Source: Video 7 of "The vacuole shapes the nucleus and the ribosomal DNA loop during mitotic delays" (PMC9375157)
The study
The authors arrest Saccharomyces cerevisiae before anaphase (mid-M), mainly with nocodazole, which depolymerizes microtubules, and use fluorescent markers to study how the rDNA array, the nuclear envelope and other cell structures are arranged. Yeast keeps its nuclear envelope during mitosis.

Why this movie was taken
It follows single living cells as the arrest sets in. An asynchronous culture was immobilized on coverglass and filmed right after nocodazole was added, every 5 min for 3 h (clock printed, 0 to 180 min). Two cells are shown, one per row; both had small buds (early S phase) at the start. Columns, left to right: Hta2-mCherry (red, histone, chromatin); Sec61-YFP (yellow, nuclear envelope and endoplasmic reticulum); Net1-CFP (cyan, rDNA); merge. Each frame is a single confocal superresolution (Airyscan) z plane, so structures may leave focus and the 3D shape may differ. Scale bar 3 µm.

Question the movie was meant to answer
Do the shape of the nucleus and the form and position of the rDNA change after nocodazole addition, and if so, how and when?

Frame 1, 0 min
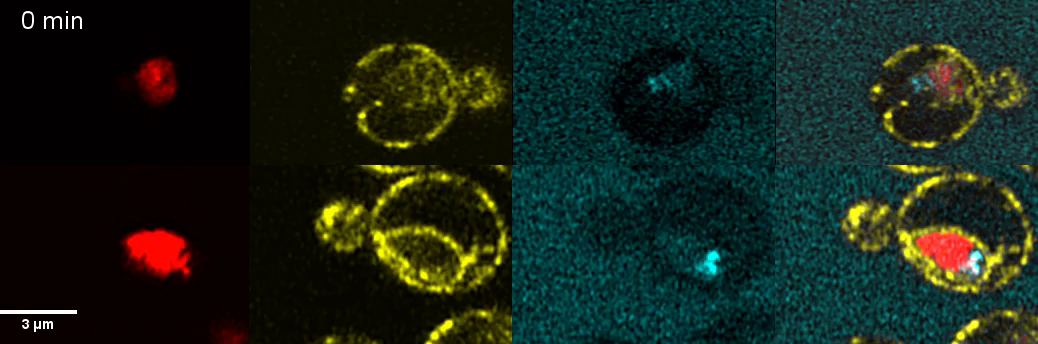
Each yeast cell keeps its genome inside a nuclear envelope that stays closed through mitosis and is continuous with the ER, so Sec61 outlines both the nucleus and the cortical ER under the plasma membrane. Hta2 marks the bulk chromatin. Net1 binds the rDNA, the tandem repeats on chromosome XII that organize the nucleolus, typically at the envelope opposite the spindle pole body. Microtubules from that pole hold the centromeres and help position the nucleus near the bud. Nocodazole removes them; cells then replicate and grow, but unattached kinetochores keep the spindle checkpoint on and block anaphase. The test is what happens to the envelope and rDNA while division stalls and growth continues.

Both cells still look like interphase cells: small buds, already containing ER, and one undivided nucleus in the mother. In the lower cell the envelope is a smooth, closed oval near the neck, probably flattened by the vacuole, the large unlabelled space beside it. Net1 forms a compact cluster at the nuclear end away from the bud, next to the chromatin and largely excluding it. The upper cell has the same polarity, with a fainter, looser Net1 patch, but its envelope is poorly resolved in this plane, so its nuclear shape is uncertain.

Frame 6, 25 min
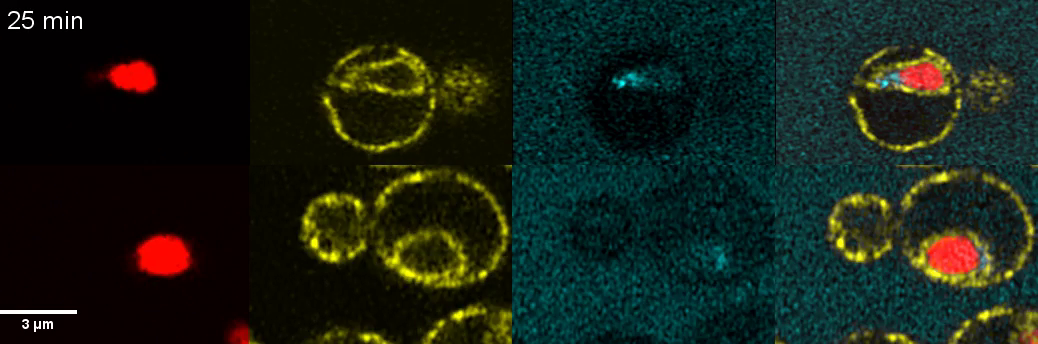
Both cells are still growing without dividing their nuclei, as expected early in nocodazole, when budding and S phase do not need microtubules. The lower cell shows growth best: its bud widens from roughly 2 to 2.6 µm, while its nucleus stays in the mother. That nucleus also rounds up as its bud-facing end withdraws from the neck, probably because microtubules no longer pull it there, although rotation through the single plane could contribute. Net1 stays at the end away from the bud; its brightness rises and falls between time points, so its dimness now suggests focus change rather than lost rDNA.

The upper cell's envelope, now resolved, is a compact oval at 10–15 min, then lengthens along the large vacuole. By 25 min it tapers away from the bud, with Net1 in the taper and most Hta2 in the broad part. This may be the first envelope extension around rDNA, but Net1 already reached that way at 5 min, so later frames must show whether it persists.

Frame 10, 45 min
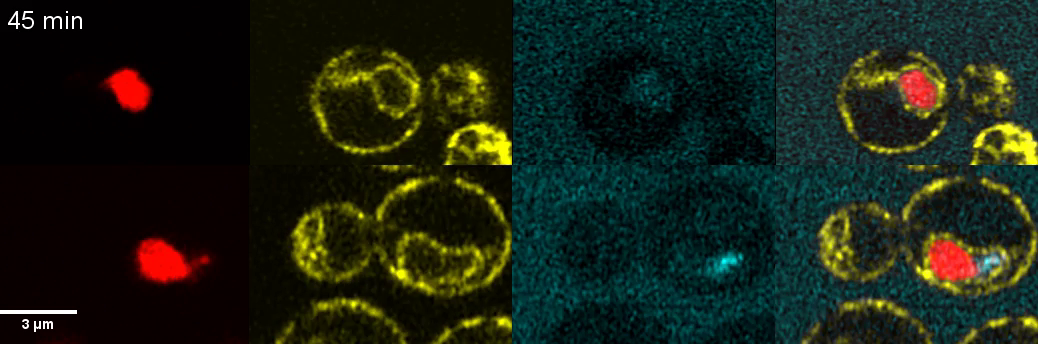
The lower cell's nucleus is now reshaping on its rDNA side while division stays blocked. Its envelope tapers around Net1 at 30 min, looks slightly more compact at 35–40 min, and by 45 min is a bent body about 3.2 µm long in section, versus 2.7 µm at 25 min. It was already about 3.5 µm long at 0 min, when it reached toward the neck, so this is not clear net lengthening; what is new is that the narrow end lies around the rDNA. Bulk Hta2 stays in the bud-facing part, a Net1 bar of about 1 µm occupies the extension, and a thin Hta2 strand reaches into it, as expected if the rDNA and its flanking chromatin are drawn there. The bud has reached about 3 µm without receiving the nucleus. Probably, continued membrane synthesis lets the envelope yield around the nucleolus, as in other mitotic delays (PMC10298490), and the vacuole shapes the bend.

The upper cell's envelope taper is not resolved after 30 min, its chromatin body looks round by 35–40 min, and only diffuse Net1 remains. Its chromatin nevertheless keeps a faint Hta2 tail along a Sec61 band pointing away from the bud. The tail is about 1 µm long at 25 min and 1.6 µm by 45 min, so the extension probably persists and lengthens while its rDNA lies out of focus.

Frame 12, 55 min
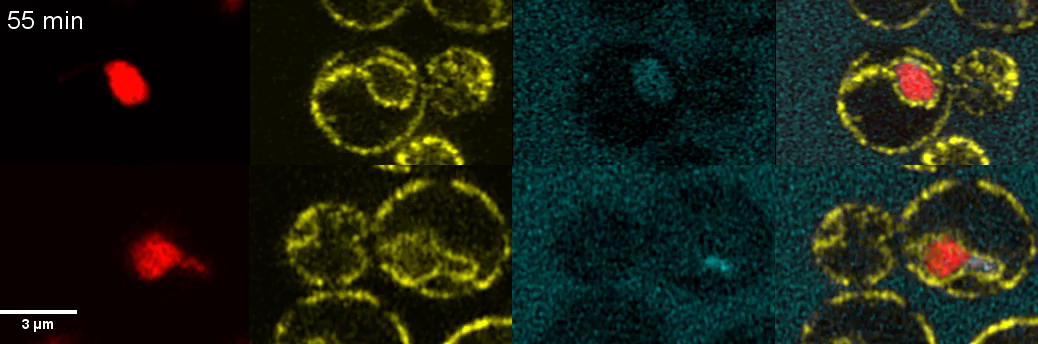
The rDNA side of the lower cell's nucleus has become a distinct narrow finger, while bulk chromatin stays in a rounded body on the bud side. At 50 min this nucleus was blurred, but by 55 min Sec61 outlines the finger, with a Net1 bar of about 1.1 µm and a thin Hta2 strand of similar length inside. The same arrangement before and after the blur argues for a lasting extension. Probably the envelope expands locally around the rDNA while its flanking chromatin is drawn out.

The upper cell's chromatin thread has lengthened. A faint Hta2 line now runs about 2 µm away from the bud along the vacuole, within or just beside the Sec61 band, compared with 1.6 µm at 45 min and a 1 µm tail at 25 min. This steady increase argues for an arm that is extending rather than an early taper that retracted, though a better-aligned plane may add to it. The thread may be rDNA or flanking chromatin; no Net1 line confirms rDNA in it, and the diffuse Net1-channel signal covers the chromatin body instead, possibly nucleoplasmic protein or background.

Neither nucleus has divided or entered its bud, consistent with arrest taking hold.

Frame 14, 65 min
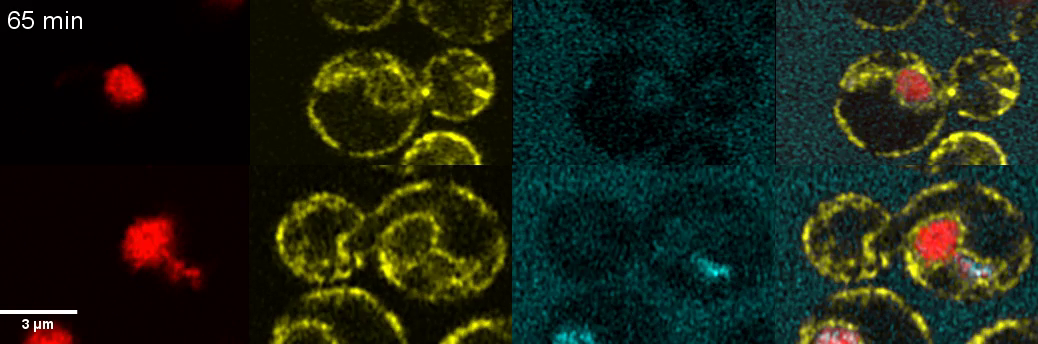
The lower cell keeps its rDNA in the narrow nuclear extension, and the array now looks more drawn out. Net1 goes from a bar of about 1.1 µm to two unequal patches at 60 min, then a beaded line of roughly 1.3 µm; the patches are probably parts of one crooked array crossing the focal plane. The Hta2 strand beside it remains joined to the bulk chromatin, which spreads irregularly at 60 min but is rounded again by 65 min, so only the rDNA-side asymmetry persists. The envelope closely wraps this rounded body, and the extension angles away along the vacuole, supporting the idea that the vacuole constrains its path.

The upper cell's Hta2 thread also persists along the Sec61 band and reaches about 2.4 µm, the longest so far, strengthening the case for a real extension. A faint Net1 speck near its far end at 65 min hints at rDNA there but is close to noise. Net1-channel haze over the chromatin body fades, probably through focus change or bleaching.

Both nuclei remain undivided in their mothers.

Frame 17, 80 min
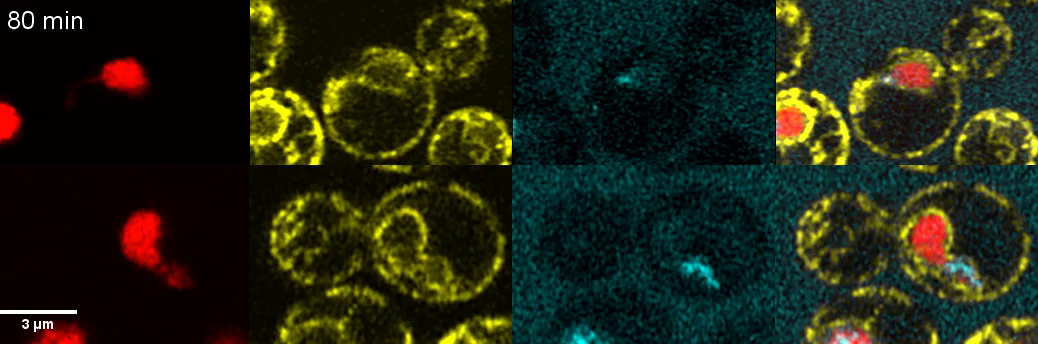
The lower cell's rDNA keeps drawing out inside the nuclear arm. Net1 is a bar of about 1.5 µm at 70 min and a bent line of about 1.7 µm at 80 min, compared with 1.3 µm at 65 min, though plane shifts may contribute. At 70–75 min the Hta2 strand runs on past the end of Net1 and finishes in a brighter knob, so chromatin with little Net1 occupies the tip. This fits a published model in which the growing nucleolar finger pulls in the distal arm of chromosome XII (PMC10298490), but no locus is marked here. Sec61 closely wraps the bulk chromatin, which is bean-shaped by 80 min and tapers toward the rDNA.

The upper cell shows a similar layout. Net1 reappears beside the chromatin body at 75 min and is a short bar of about 0.6–0.7 µm at 80 min, at the base of the Hta2 thread, its first clear signal since 25 min. Its sudden return probably reflects focus, not rDNA reassembly. The thread curves for about 2.2 µm along the vacuole and also ends in a small knob; a Net1 speck near the tip is too faint to assign.

Both nuclei remain undivided, so nuclear asymmetry persists without anaphase.

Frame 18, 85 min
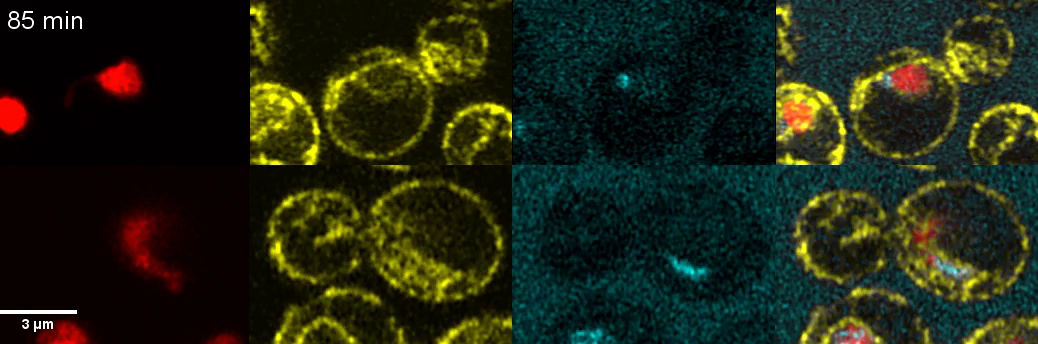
Both cells keep their rDNA on the side of the nucleus away from the bud, and neither nucleus divides. In the lower cell, bulk Hta2 abruptly becomes dim and patchy while Sec61 changes from a ring around it to a mottled sheet. Together these suggest that the plane now grazes the nuclear surface, not that chromatin dispersed or the envelope broke. Net1 nevertheless stays sharp, as a smoother, curved line of similar length with the Hta2 strand beside it, so the rDNA extension probably lies at a different height from the centre of the chromatin body. Whether the array has straightened or is simply cut differently cannot be decided from one plane.

In the upper cell, the chromatin body tapers into the persistent Hta2 thread, and Net1 shrinks to a spot of about 0.4 µm at that junction. The distal Net1 speck is no longer distinct, so the thread's end still cannot be assigned to rDNA. The thread's stable course beside the Sec61 band suggests a lasting, drawn-out chromatin connection along the vacuole.

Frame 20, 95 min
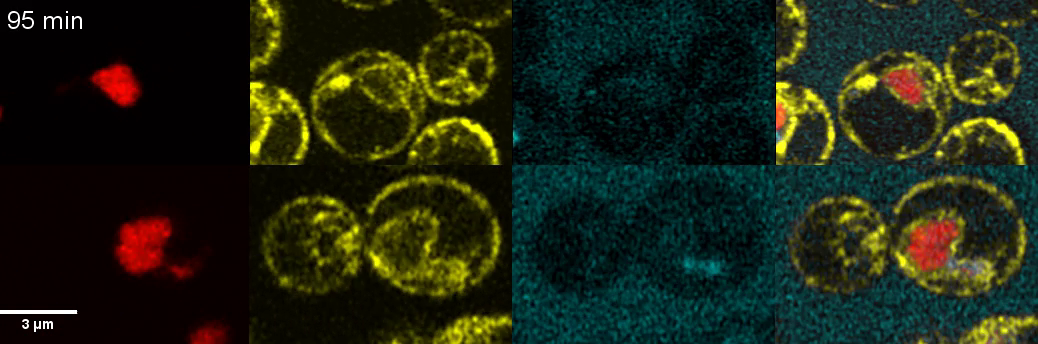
The lower cell's nucleus is now one continuous, bent compartment, with its rDNA held in an arm that curves along the vacuole. At 90 min the bulk chromatin is still out of plane, but Sec61 outlines a long, narrow pocket around a sharp Net1 line of about 1.5 µm, with the Hta2 strand running through it. By 95 min the chromatin body is bright and wrapped in envelope again, supporting the earlier reading that the plane had only grazed it. Net1 is now dim and blurred at similar length, so focus moved from arm to body; the rDNA did not visibly condense or retract.

The upper cell keeps its Hta2 thread, now fainter, while Net1 fades to background, probably out of plane. Sec61 outlines the chromatin body clearly and forms a new bright patch over the thread, beyond the body's taper. This may be extension envelope seen edge-on or stacked with ER; one time point cannot show membrane accumulation.

Neither nucleus has divided or entered its bud.

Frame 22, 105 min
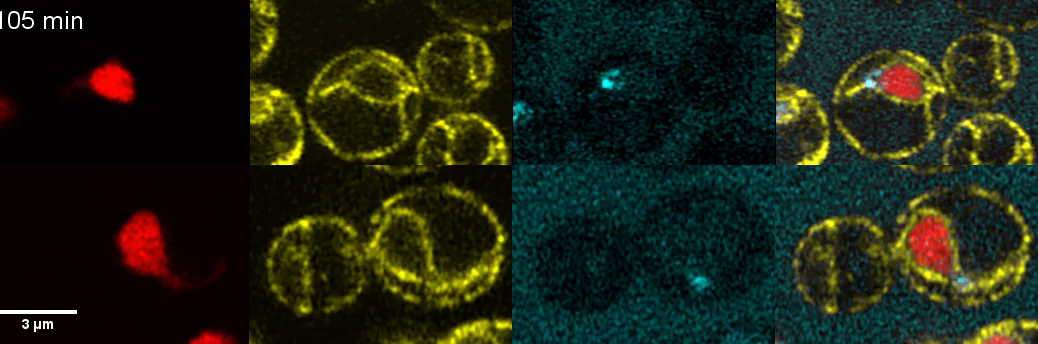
The lower cell's nucleus now resolves into a teardrop whose tapered end feeds a long, thin arm around the vacuole. Bulk Hta2 goes from lobed to smooth, and its strand, the longest seen so far at nearly 3 µm, arcs along the vacuole's edge by 105 min. Sec61 closely outlines the chromatin body, and an inner Sec61 layer follows the vacuole parallel to the cortical ER; part of it is probably the arm's envelope. Net1 shortens over two time points to a spot of about 0.8 µm near the strand's base, leaving about 2 µm of strand without visible Net1. Because the strand did not shorten, this is more likely an array leaving the plane than rDNA condensing, though the distal strand could be flanking chromatin.

In the upper cell, Net1 returns as a bright patch of about 0.9 µm beside the chromatin body, near the Hta2 thread's base, so its loss at 95 min was focus. The visible thread is now shorter, about 1.4 µm at 105 min against 2.4 µm at 60–65 min; it may be shortening or tilting out of the plane. The bright Sec61 patch resolves into a thin line along the vacuole, arguing against membrane accumulation.

Neither nucleus has divided.

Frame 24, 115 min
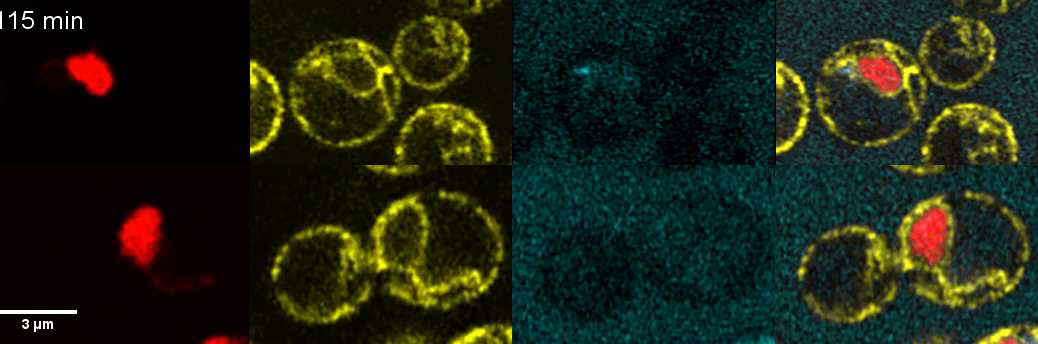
Both cells hold the arrested arrangement: bulk chromatin in an undivided nucleus on the bud side of the mother, with a thinner chromatin extension pointing away from the bud.

In the lower cell, the chromatin body changes from a teardrop to a more compact oval by 115 min, leaving a sharply defined Hta2 strand that curves along the vacuole. The strand stays about 2.7–3 µm long, the same as at 105 min, so the arm is maintained rather than still growing, and it ends in a brighter Hta2 knob. Sec61 wraps the body and follows the vacuole beside the strand. Net1 fades to background while the strand stays in focus, so the array has either left the plane or this strand is mostly flanking chromatin; its rDNA content is unresolved.

In the upper cell, the long thread is no longer seen. By 115 min a short, broad, faint Hta2 lobe of about 1.4 µm has taken its place beside the chromatin body, which could be the arm folding or widening, or a tilted view of it. Net1 is a bar of about 1 µm at 110 min and a dash of about 0.6 µm at 115 min in this region. The rDNA keeps its side, but one plane cannot establish condensation.

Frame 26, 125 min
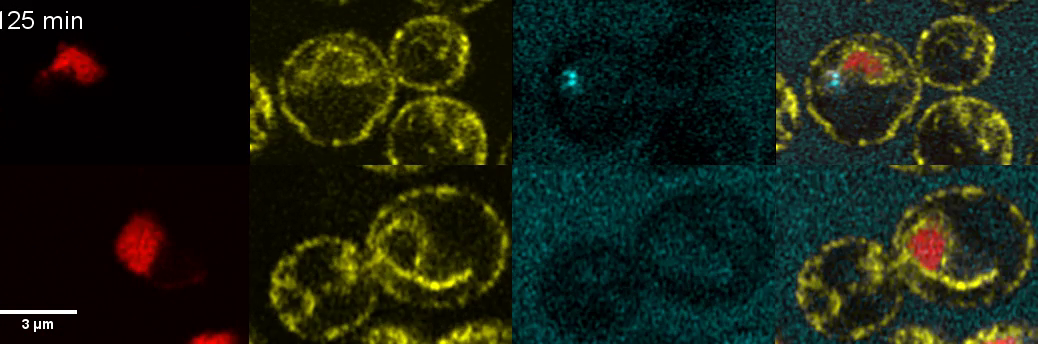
The lower cell's arm now looks like the rim of a second, chromatin-poor nuclear lobe. At 120–125 min faint Hta2 signal fills a pocket about 2 µm across beside the bulk chromatin; the thin strand forms the pocket's outer edge, and a smooth Sec61 arc follows that edge along the vacuole. This suggests that the envelope here has widened from a narrow finger into a pocket, with the strand lying against its wall, although blur from chromatin above or below the plane could add to the fill. The chromatin body rounds up at 120 min inside a closed Sec61 outline, then loses focus. Net1 shows only diffuse haze, leaving the rDNA there unresolved.

In the upper cell, rDNA occupies the short chromatin lobe that replaced the thread. Net1 brightens at 120 min into a cluster about 1.2 µm across, then becomes two close spots by 125 min, and both overlap the Hta2 lobe beyond the chromatin body. The spots could be a folded array or one array crossing the plane. The chromatin body changes from rounded to arched over the vacuole while Sec61 becomes mottled, so a tilted or grazing section could explain the new shape.

No chromatin enters either bud.

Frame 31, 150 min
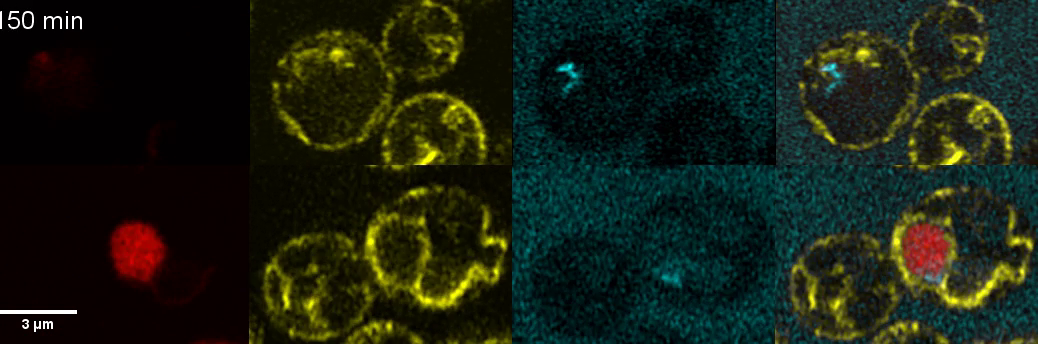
The lower cell's chromatin strand now bends back toward the bulk chromatin, so the nuclear arm looks like a handle rather than a one-way finger. By 145–150 min the faint Hta2 rim and the chromatin body enclose a darker centre, and Sec61 follows the rim's outer edge. In nocodazole-arrested yeast a handbag-shaped nucleus, with bulk chromatin as the bag and a thin handle, is well known (PMC10298490). Net1 marks a spot beside the strand's bright far end at 135 min, then a patch of about 0.9 µm against the bulk chromatin from 140 min, fading by 150 min. Successive sections probably catch different parts of a long array, though the far spot was seen only once. Bulk chromatin looks larger and round by 145–150 min, probably because the section again crosses its middle.

The upper cell's nucleus becomes two-lobed. A dimmer Hta2 lobe joins the main body through a waist at 135–140 min, and Sec61 outlines the elongated pair at 140–145 min. Net1 opens into a C of about 1.4 µm at 130 min, then ring-like and beaded forms around the dim lobe, consistent with a folded rDNA loop. At 150 min the main body drops to a faint cloud while Net1 stays sharp, best explained by focus.

Neither nucleus divides.

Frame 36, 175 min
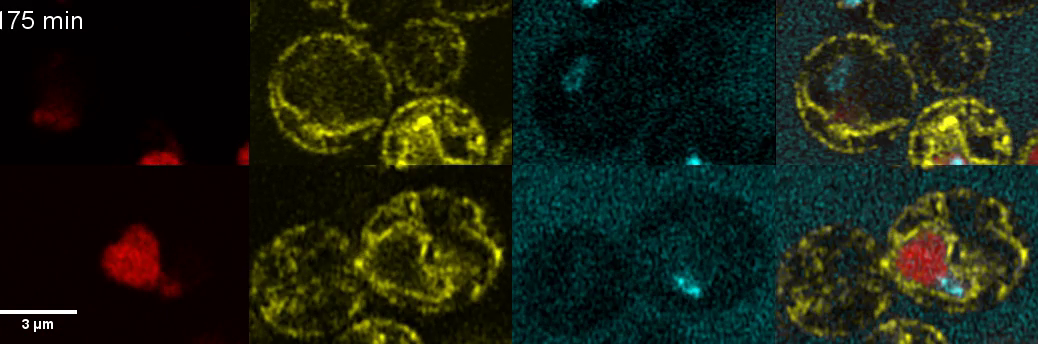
The lower cell's chromatin now forms a closed loop. At 155–160 min a thin Hta2 line leaves the bulk chromatin, arcs about 2 µm out and returns to it around a dark space; Sec61 lines the loop and at 165 min rings an unlabelled hole. In other nocodazole-arrested cells the vacuole occupies such a hole (PMC10298490), and it probably does here, but it is not marked. Net1 stays at the body end, as a bar of about 0.9 µm at 155–160 min and an oblique line of about 1.2 µm by 175 min, so most of the loop in this plane is poor in Net1. At 170–175 min a faint Hta2 patch and mottled Sec61 remain where the loop was, suggesting that the plane grazes it rather than that it retracted.

In the upper cell, the bulk chromatin is no longer on the bud side. It lay about 1.7 µm from the neck at 145 min, is a faint cloud in mid-mother at 155–160 min, and lies about 3.4 µm from the neck by 165–175 min, as far as the rDNA lobe. Net1 rings that lobe at 155–160 min, up to 1.8 µm long, then weakens. Faint Hta2 links the two lobes at 165 and 175 min and neither is in the bud, so this is a two-lobed nucleus bent around the vacuole, not anaphase. Cell tilt or a plane change may exaggerate the shift.

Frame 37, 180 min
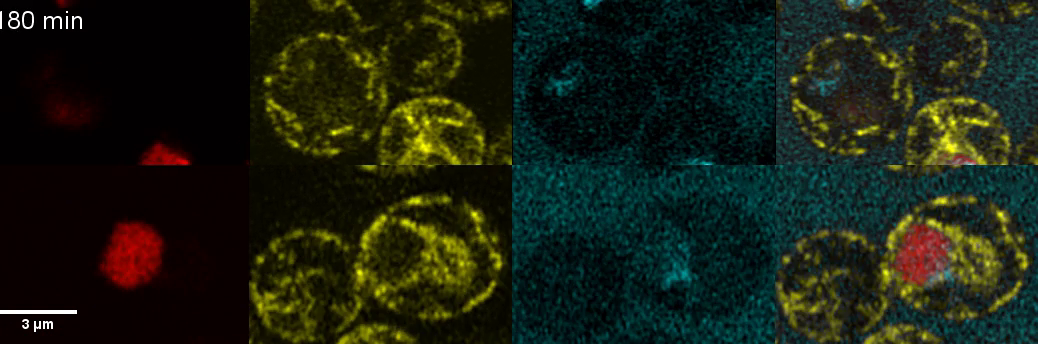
Three hours into nocodazole, both cells still hold one undivided nucleus in the mother, with rDNA in a domain apart from the bulk chromatin. In the upper cell, Net1 is a small, irregular patch over the faint Hta2 lobe, about 1.6 µm from the dim main chromatin body, so the separation persists. That body remains about 3 µm from the bud neck, so the early rule that bulk chromatin faces the bud and rDNA points away no longer describes this cell simply. In the lower cell, bulk chromatin looks rounder and its short projection disappears, while Net1 blurs at the same flank. Sec61 becomes a broad mottled sheet beside the chromatin with a trace of Hta2 haze in it, probably the loop's envelope or ER grazed over the vacuole, so a plane shift explains this better than arm retraction or sudden membrane growth.

Across the movie, the lower cell's rDNA goes from a compact cluster to an extended line within an envelope finger by about 45–55 min, and the finger later becomes a chromatin loop. The upper cell extends a thread, then carries ring-like Net1 on a second lobe. Continued envelope growth without division probably drives this, with the vacuole shaping its path, but neither was tested here.

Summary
Budding yeast keeps its nuclear envelope closed in mitosis. Without microtubules, the spindle checkpoint blocks anaphase while growth continues; the lower bud widens from about 2 to 4 µm by 140 min. At 0 min both cells had small buds and one nucleus in the mother, with Net1-marked rDNA away from the bud. The lower nucleus first rounded up by 25 min, then by 45–55 min formed a narrow Sec61-lined finger holding a Net1 bar and a thin Hta2 strand, while bulk chromatin stayed on the bud side. Net1 lengthened from about 1 µm at 45 min to 1.7 µm at 80 min, and the strand reached nearly 3 µm along the vacuole at 105–115 min. It then became the rim of a faint pocket (120–125 min) and a closed chromatin loop (155–160 min). The upper cell's thread grew from about 1 µm at 25 min to 2.4 µm at 60–65 min, then gave way to a short lobe carrying ring-like Net1 (130–160 min). By 165 min its bulk chromatin had left the bud side. Neither nucleus divided or entered its bud by 180 min. Continued envelope growth probably drives the extension.

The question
Largely yes, in two cells. Nuclear shape and rDNA form both change after nocodazole: an rDNA-side finger by 45–55 min, a drawn-out Net1 line at 65–95 min, and late loop-like or two-lobed nuclei (about 120–165 min). The upper cell supports this less firmly: its envelope is often unresolved and its Net1 is intermittent, clear at 20–25 min in the early taper, at 75–85 min at the thread's base, and from 100 min in or near the later lobe. The rDNA moves out from beside the bulk chromatin into the extension. It stays on the side away from the bud in the lower cell; in the upper cell that polarity is lost by 165–175 min, when rDNA and bulk chromatin are about equally far from the neck. The sectioned nucleus was not clearly larger than at 0 min during the first extension, so envelope growth itself is not measured. With one plane and no untreated control, cause and frequency remain open.

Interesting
1. The extension follows the vacuole's edge in both cells (55–125 min), and the lower cell's late chromatin loop surrounds an unlabelled hole (155–165 min). Nocodazole-arrested nuclei are known to form rings around the vacuole (PMC10298490), so the hole is probably vacuole. Whether the vacuole guides the envelope by contact or just takes up the space is unknown. Test: label the vacuole membrane, image in 3D, and remove nucleus–vacuole junctions (*nvj1Δ*) or alter vacuole size.

2. Much of the Hta2 strand lacks visible Net1 (lower cell from 105 min, upper cell 55–95 min), and at 70–75 min it ends in a Hta2 knob beyond Net1. The distal arm of chromosome XII may be drawn into the tip: in Nem1-depleted interphase yeast, most one-way rDNA bars carry that arm's telomere in the bar or near its tip (PMC12090705). Thin rDNA or focus could also explain it. Confidence is good for the strand and low for its identity. Test: place operator arrays on both sides of the rDNA and near the telomere, and film z-stacks.

3. Bulk chromatin stays on the bud side for over two hours without microtubules, then leaves it in the upper cell (145–165 min). Something else may hold it at first, or the vacuole may pen it there; the late shift could be nuclear bending or cell tilt. Any anchor is a guess. Test: mark spindle poles and centromeres, confirm microtubule loss, film z-stacks, and disrupt candidate envelope tethers.

